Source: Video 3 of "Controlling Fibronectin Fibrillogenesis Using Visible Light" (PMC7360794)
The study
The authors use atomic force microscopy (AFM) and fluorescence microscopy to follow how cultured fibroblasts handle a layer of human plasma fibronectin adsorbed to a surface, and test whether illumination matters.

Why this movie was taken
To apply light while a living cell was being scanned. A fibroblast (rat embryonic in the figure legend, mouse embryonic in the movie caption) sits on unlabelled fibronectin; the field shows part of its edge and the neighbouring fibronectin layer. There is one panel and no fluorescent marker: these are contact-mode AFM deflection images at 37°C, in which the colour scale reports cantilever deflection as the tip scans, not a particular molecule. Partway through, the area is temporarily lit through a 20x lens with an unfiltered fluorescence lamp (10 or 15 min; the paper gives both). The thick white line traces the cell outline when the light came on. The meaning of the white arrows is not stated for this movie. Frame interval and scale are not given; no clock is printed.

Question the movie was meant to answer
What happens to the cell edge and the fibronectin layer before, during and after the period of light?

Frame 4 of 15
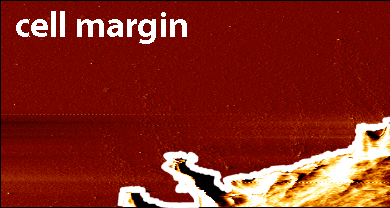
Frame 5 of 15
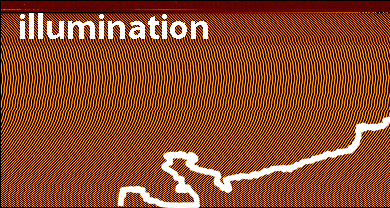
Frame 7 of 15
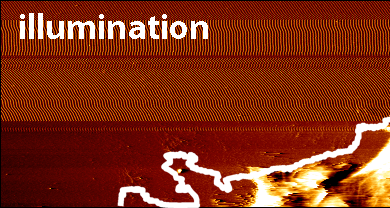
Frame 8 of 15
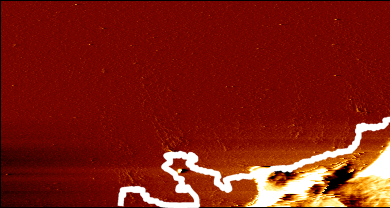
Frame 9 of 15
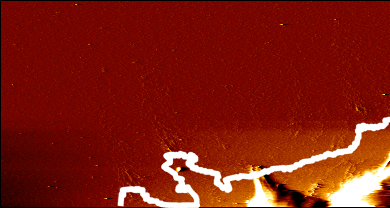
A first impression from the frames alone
Granular tracks stop close to the tips held at light onset, and the later retreat path is nearly bare. In frames 13-15, once the layer shift is allowed for, the tracks leading to both tapered projections end in dense strands at and just inside the old tips. Farther inward, the ground the long projection crossed while releasing looks smooth apart from one small lump. This could mean that adhesions stopped pulling fibronectin into fibrils around light onset, as the authors propose. A fast peel that left no time for assembly explains it equally well. My summary compared texture over all the ground released in the light. Following one projection's path is a sharper test of the authors' claim, although the thick drawn line hides part of that path.

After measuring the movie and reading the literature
Fibronectin strands end just inside light-onset cell tips
In one cell, the fibronectin strands behind two retracting tips ended roughly half to one micrometre inside where those tips stood when the lamp came on, and the next visible stretch of one tip's path was smooth; the drawn outline hides this overrun because it was not moved when the image shifted.

What cannot be tested comes first. This is one cell and two tips, with no unlit twin and unreadable frames during most of the light. The cause of the bare stretch stays open.

A fibroblast retracting across adsorbed fibronectin leaves thin strands where its tapered tips hold on. The first reader saw the tracks end at and just inside the tips' light-onset positions, with nearly bare ground farther along one path. That is correct once the movie is registered. Between frame 4 and frame 13 the layer moves 22 px up and 4 px left (18 of 18 well-matched specks). The white outline does not move with it, so in late frames it lies about 1.2 µm from the true edge.

After correction, at 2 of 2 projections the densest strands continue inside the light-onset edge, by about 1 µm, or as little as 0.5 µm at the long tip if it retreated for one more frame before the light. An independent alignment test agrees. They are present as soon as imaging recovers. Farther along the long path, alignment is no different from untouched layer, though the same test detects the dark track. Weak unaligned texture returns at the bottom of the field.

The paper reports the core: fibrils reach the edge 'but not beyond', taken as near instantaneous inhibition and as evidence against pre-formed fibrils being uncovered. Its Fig 3B already shows strands about 0.6 µm past the dotted line. The overrun does not refute light inhibition. The paper's Fig 1B and 1C show fibronectin fibrils lying inside the cell edge in ordinary cells, so strands already under the tips would look the same. What fails is the positional precision, and the argument that uncovering is excluded.

Fast release remains a live rival. The long tip withdrew about five times faster on average in the lit period than before it (a check and inference). In dark Movie 1, where two tips stepped back about 1.1 µm in 3 minutes, aligned strands were detected in newly exposed ground at one tip and not at the other. That control is therefore split, and neither tip matches a sudden snap.

Two further measurements go against a clean stop or a general overrun: aligned structures lie in later-released ground at lower right, past even the drawn line, and at the far-right edge texture drops within about half a micrometre.

Light inhibition in general rests on the paper's pre-illumination experiments, not on this cell. The finding is real, largely published, and adds a correction to one figure. Raw height images registered to specks, with speed-matched unlit tips in several cells, would decide the rest.

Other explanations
1) Arrest with strands ending exactly at the edge, as the authors state. Against: overrun at 2 of 2 tips after registration; even the authors' dotted line in Fig 3B has strands about 0.6 µm inside it. Note that instant arrest of assembly itself is NOT refuted: fibrils already beneath the cell would give the same overrun. Literal 'not beyond the edge': about 0.1.
2) Fast peel alone, no light effect needed. For: about 0.9 µm in 12 min in the dark against at least about 4.7 µm in at most about 13 min of lit period (inferred from outline and frame-8 edge), about 5-fold faster on average; dark fibril extension is quoted as 157±107 nm/min; 1 of 2 fast dark tips in Movie 1 left no detectable aligned strands. Against: the other fast dark tip, about 0.35 µm/min, left clear ones. About 0.3 as sole cause of the bare stretch.
3) Assembly went on for the first minutes of light. Fits the overrun, but frames 5-6 are unreadable and fibrils under the cell fit as well. About 0.15.
4) Artefact of contrast scaling or the thick line. Scaling changes in frames 13-15 and the line hides y about 153-170, but nulls were measured in the same frames and Fig 3B shows the gap independently. About 0.05.
5) The right-hand strands are membrane remnants, not fibronectin: about 0.5, for those only.

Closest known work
PMC7360794 (opened): same cell and tips, same smooth ground beyond; differs in placing the stop at the edge. What is left as new is only the registered position of the strand ends (2 of 2 tips, one cell) and its consequence for the 'not pre-formed' argument. Gudzenko and Franz 2015 (step-wise fibril extension by dark AFM): not found in the open collection, known only as cited in PMC7360794. PMC9462884 (opened, passages): fibronectin fibrils form as α5β1 integrins move from peripheral adhesions towards the cell centre, which places fibrils inside the edge; no light or retraction. PMC4619307 (listing only, not opened): red light, reactive oxygen species and reduced skin fibroblast migration; the listing does not mention fibronectin fibrils.

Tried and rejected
Small-box registration failed: search range too small (14 px) and the drawn line dominated; a masked wide search and single specks fixed it. A first distance profile used a cell mask that did not fill and is discarded (region rows), redone in a check. Automatic tip tracking in Movie 1 is unreliable in early frames; only the 12 to 13 step is used. My first reading that strands appear in newly exposed dark ground at both Movie 1 tips was by eye; measured, it holds at 1 of 2. Using fringe-free top rows to time light-on was rejected, since all three lit frames have them. Movie 1 frames 14-19 are labelled copies.

